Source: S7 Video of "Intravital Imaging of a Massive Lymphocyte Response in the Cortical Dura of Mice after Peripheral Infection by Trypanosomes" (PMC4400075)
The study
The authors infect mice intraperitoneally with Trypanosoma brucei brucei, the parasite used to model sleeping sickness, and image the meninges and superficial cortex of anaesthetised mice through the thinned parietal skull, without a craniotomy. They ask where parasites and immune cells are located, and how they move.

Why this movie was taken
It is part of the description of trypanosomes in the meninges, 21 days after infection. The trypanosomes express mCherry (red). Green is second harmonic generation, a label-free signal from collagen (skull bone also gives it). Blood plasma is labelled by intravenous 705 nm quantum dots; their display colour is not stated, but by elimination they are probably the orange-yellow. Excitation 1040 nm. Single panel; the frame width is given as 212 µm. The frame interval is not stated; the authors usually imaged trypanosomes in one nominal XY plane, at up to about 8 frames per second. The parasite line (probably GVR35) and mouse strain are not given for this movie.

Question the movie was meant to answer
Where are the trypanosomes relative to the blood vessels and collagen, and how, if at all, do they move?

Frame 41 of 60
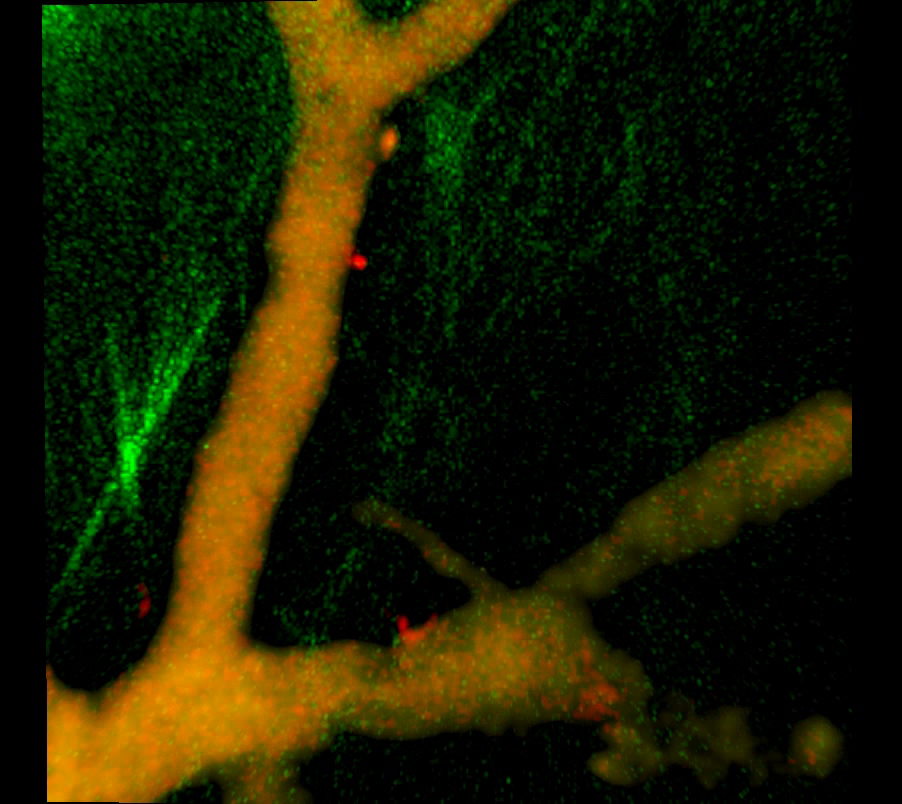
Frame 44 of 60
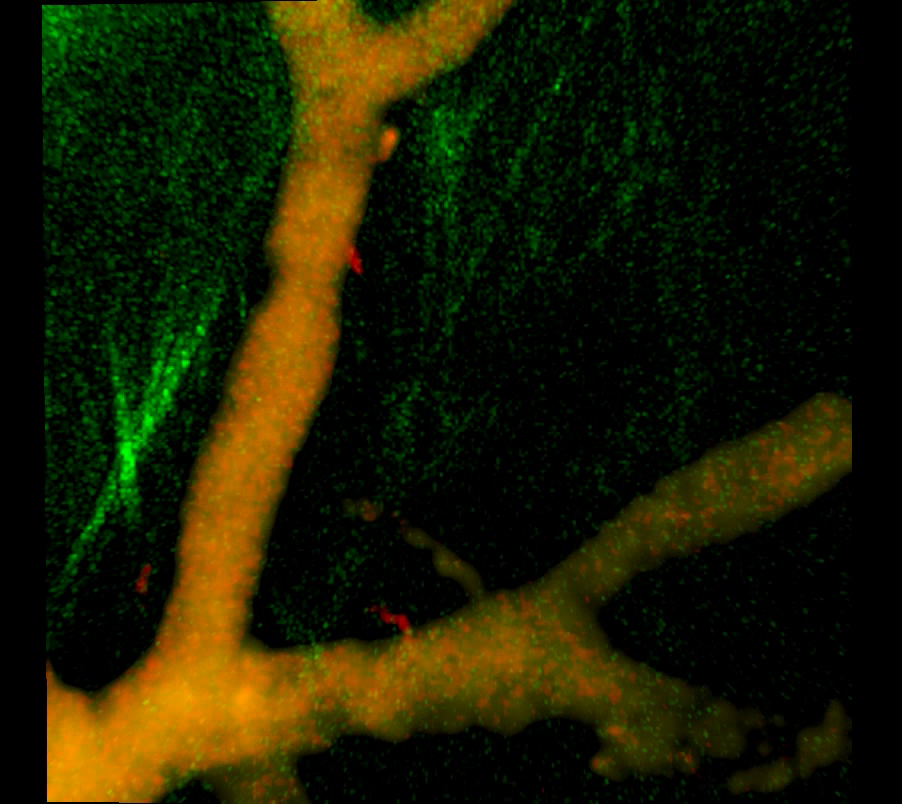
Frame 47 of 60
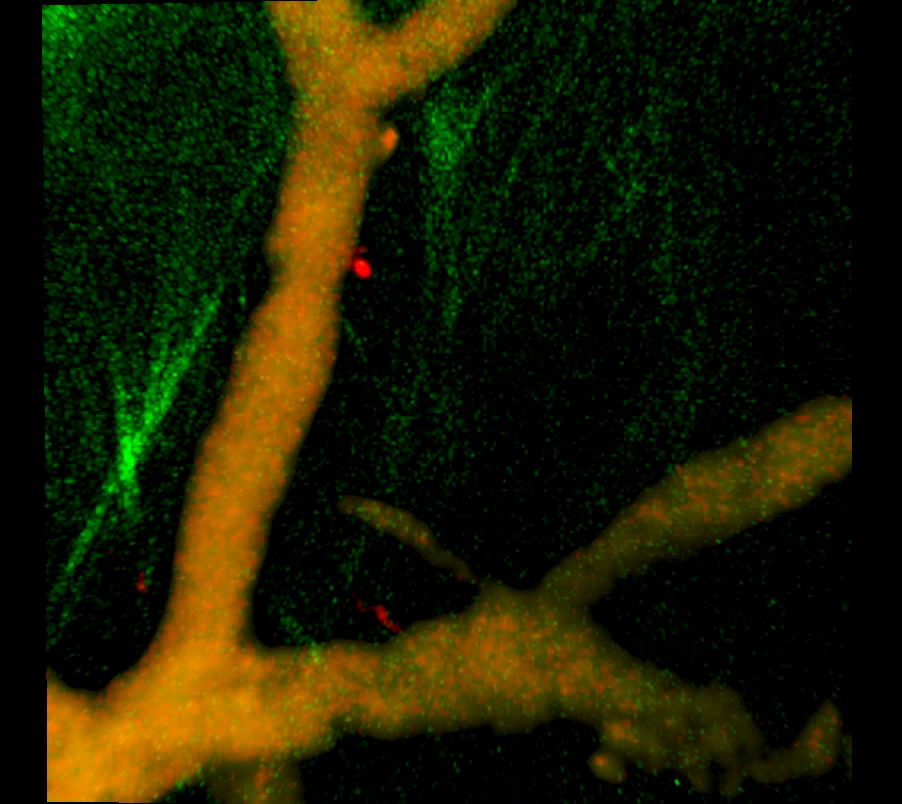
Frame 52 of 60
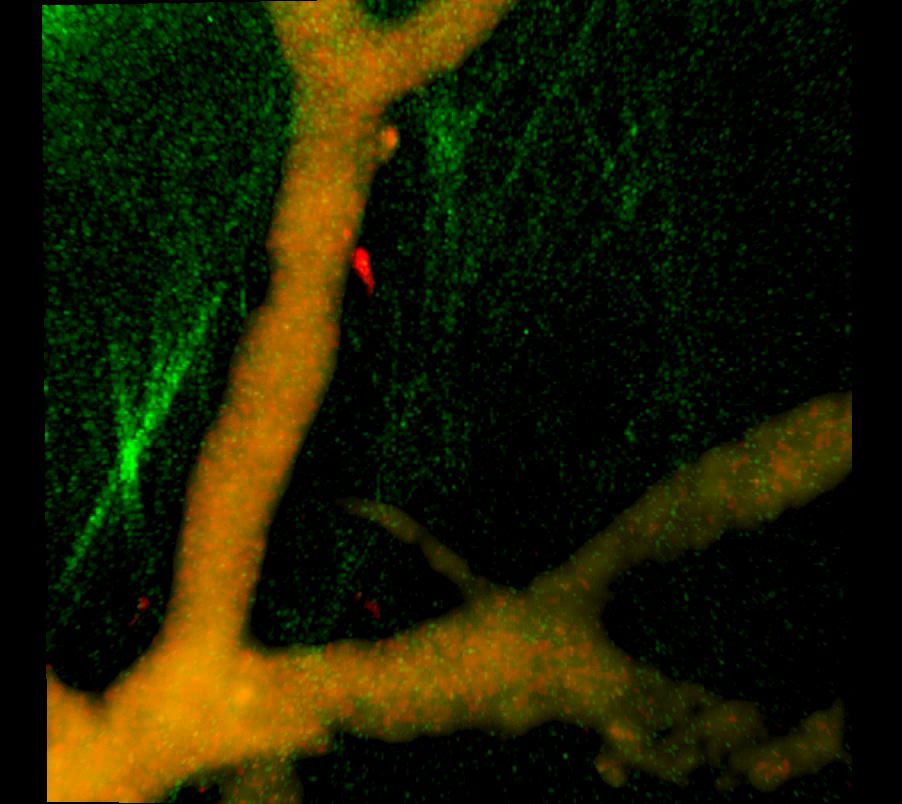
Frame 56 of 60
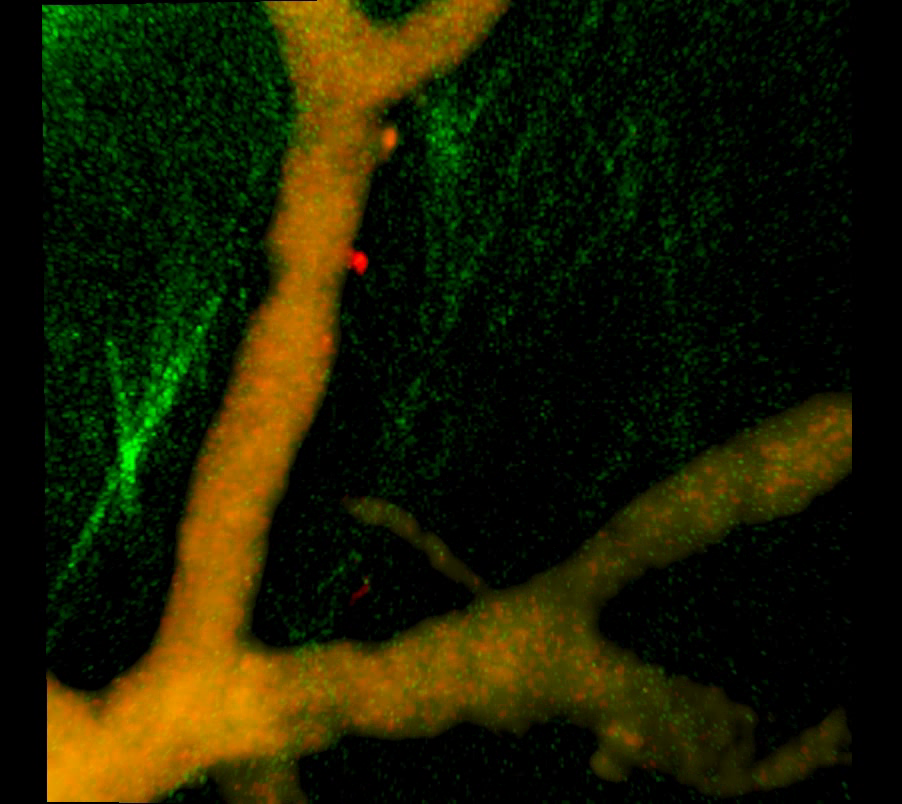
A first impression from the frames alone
Parasite docks at one wall site, sometimes as two lobes straddling the plasma edge, then vanishes there. Seen: after returning from the knob, the parasite becomes a compact body at one place on the trunk margin. It nearly vanishes at 39 and is back there by 41. In 41 and 46-49 a bright lobe sits outside the plasma, with a dimmer mCherry part overlapping the plasma edge. It is bright and compact from 48, extends a tapering tip outward at 52-53, retracts it by 54-56, shrinks to a speck at the margin by 58 and is gone by 60. Inference: the roughly 6 µm width is more than a slender trypanosome seen end-on should give, so the cell may be folded or coiled around a held point. A lobe on each side of the edge, followed by loss at that edge, is the pattern expected of wall crossing (here toward the blood), of attachment by one end, or of probing a gap between endothelial cells. Sliding over or under the curved vessel would look the same in one plane and remains the simpler reading.

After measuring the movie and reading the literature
Trypanosome lingers against one vessel wall spot
In one movie, one sleeping-sickness parasite outside a small vessel in the brain's covering balls up at one point beside the vessel and then fades there; this is most simply a pause followed by tilting out of the imaged plane, and entry into the blood was not shown.

What could not be tested comes first: depth, attachment and the wall itself are invisible in this single plane, so the cause is inferred. The result is one event in 1 of 3 tracked parasites.

Seen: after returning from the knob, the parasite stays beside the narrowed trunk. Over frames 37-58 its centre varies by 0.5 um in x and 0.9 um in y; its 20-frame radius falls to about 1 um from 5-13 um. Neither other parasite in the movie becomes so tight. At 48-51 it is about 8 by 6 um with summed red like that of the extended cell, so it is probably folded or curled, although saturation broadens it. Tip extension at 52-53 and fading by 58 are real.

The straddling needs correction. Both visible lobes at 46-49 lie outside the plasma edge, and at most 7% of bright signal is inside in frames 36-58; one tiny patch at 59 is mostly inside. A much dimmer overlap lies 1-2 um inside the edge at 37-47 (+22.6, controls -3.0 +/- 2.7) and 55-57, is absent at 48-51 when the blob is brightest, and is weakly present at 59-60 (+24.7, controls 0.5 +/- 10.8). Blur is therefore unlikely, but a compression halo could hide overlap at 48-51. The plasma margin is a slope nearly 6 um wide, so this strip is where a cell above or below the curved flank would project.

Entry into the blood is poorly supported: no bright body in the lumen, no dent, and dim signal still at the site at the end. A red spot running along the inner margin at 51-59 was upstream first, so it is not a piece of this cell.

Tight dwelling is not special to walls: 3 of 4 long tracks in S2 and 12 of 30 in S4 reach it, one S2 cell about 54 px from plasma, although frame times are not matched. The other two parasites also fade late, so a small focal shift may contribute. The paper reports confinement and motion through the plane; Fig 4B shows parasites beside vessels, not this event. The nearest opened work is on a fish trypanosome that tumbles, turns or drills in spaces beside vessels and anchors inside them.

Inferred: a pause in a perivascular pocket with tilting out of plane (about 75%); end-anchoring on the outside (about 17%); entry into blood (about 4%). A fast z-stack with a wall marker would decide.

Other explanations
(a) Held by one end on the outer wall or a nearby fibre: about 0.17. For: sub-micrometre dwell, tip extends and retracts while the base stays; neither other parasite here dwells so tightly. Against: similar dwell without a wall in S2; no end could be identified.
(b) Crossing into the blood: about 0.04. For: dim red 1-2 um inside the projected edge at 37-47, 55-57, 59-60; a tiny patch mostly inside at 59. Against: no bright body in the lumen, no dent, residual still at the site at 59-60. The apparent reversal at 48-51 is weaker evidence, because a dark compression halo around the saturated blob could hide overlap (not tested).
(c) Probing a gap between endothelial cells: about 0.02. Not testable here.
(d) Artefact (drift, blur, bleaching, focus) for the dwell itself: about 0.02. Drift is nil. Blur is disfavoured for the overlap because overlap is lowest when the blob is brightest. A focal shift could still explain part of the final fading.
(e) A separate red spot runs down the inner margin at 51-59 (y 229 to 374) and contaminates 52-54. It was upstream at 51-52, so it did not come off this cell. Identity unknown.

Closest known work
Nearest: PMC6759355 (passages read), Trypanosoma carassii in zebrafish. Posterior-end anchoring inside the caudal vein; in interstitial space beside vessels, tumbling, whip-like turns, and drilling at dead ends. Same: a trypanosome moving its body within a confined space near a vessel. Differs: fish species, luminal anchoring, high-speed imaging. Left as new: one mouse-dura case of a T. brucei staying at one abluminal wall spot with a dim edge overlap.
PMC4400075 (source, read in part): confined tracks and out-of-plane motion; this site not described in passages read.
PMC3432051 (passages read): T. brucei in perivascular space of cortical venules; active crossing could not be determined.
PMC5595162 (passages read): same group, trypanosomes near small dural vessels, volumes about 50 um.
PMC10651106 (passages read): lymph nodes; no wall docking in the passages seen.
PMC8480285: tried, not available.

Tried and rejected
Bright lobes straddling the edge: rejected by position. First overlap measure (bright mask, baseline including docked frames) showed almost no overlap and ran against the later result; the second (baseline 5-34, control rows) shows a dim overlap. Vessel brightness or motion as cause: green at the dock row changes by at most 2.6 units, though controls fall by 3-6; the measure subtracts green. Piece carried off in the lumen: rejected, spot already upstream. Tight dwell unique to walls: rejected by S2, but not matched by the other two parasites in this movie. Limits of the comparison: S7 frame interval is unknown so 20-frame windows are not time-matched; S2 pixel size is estimated; linking in crowded S4 may join neighbours; S4 is at 32 days, when movements are shorter.

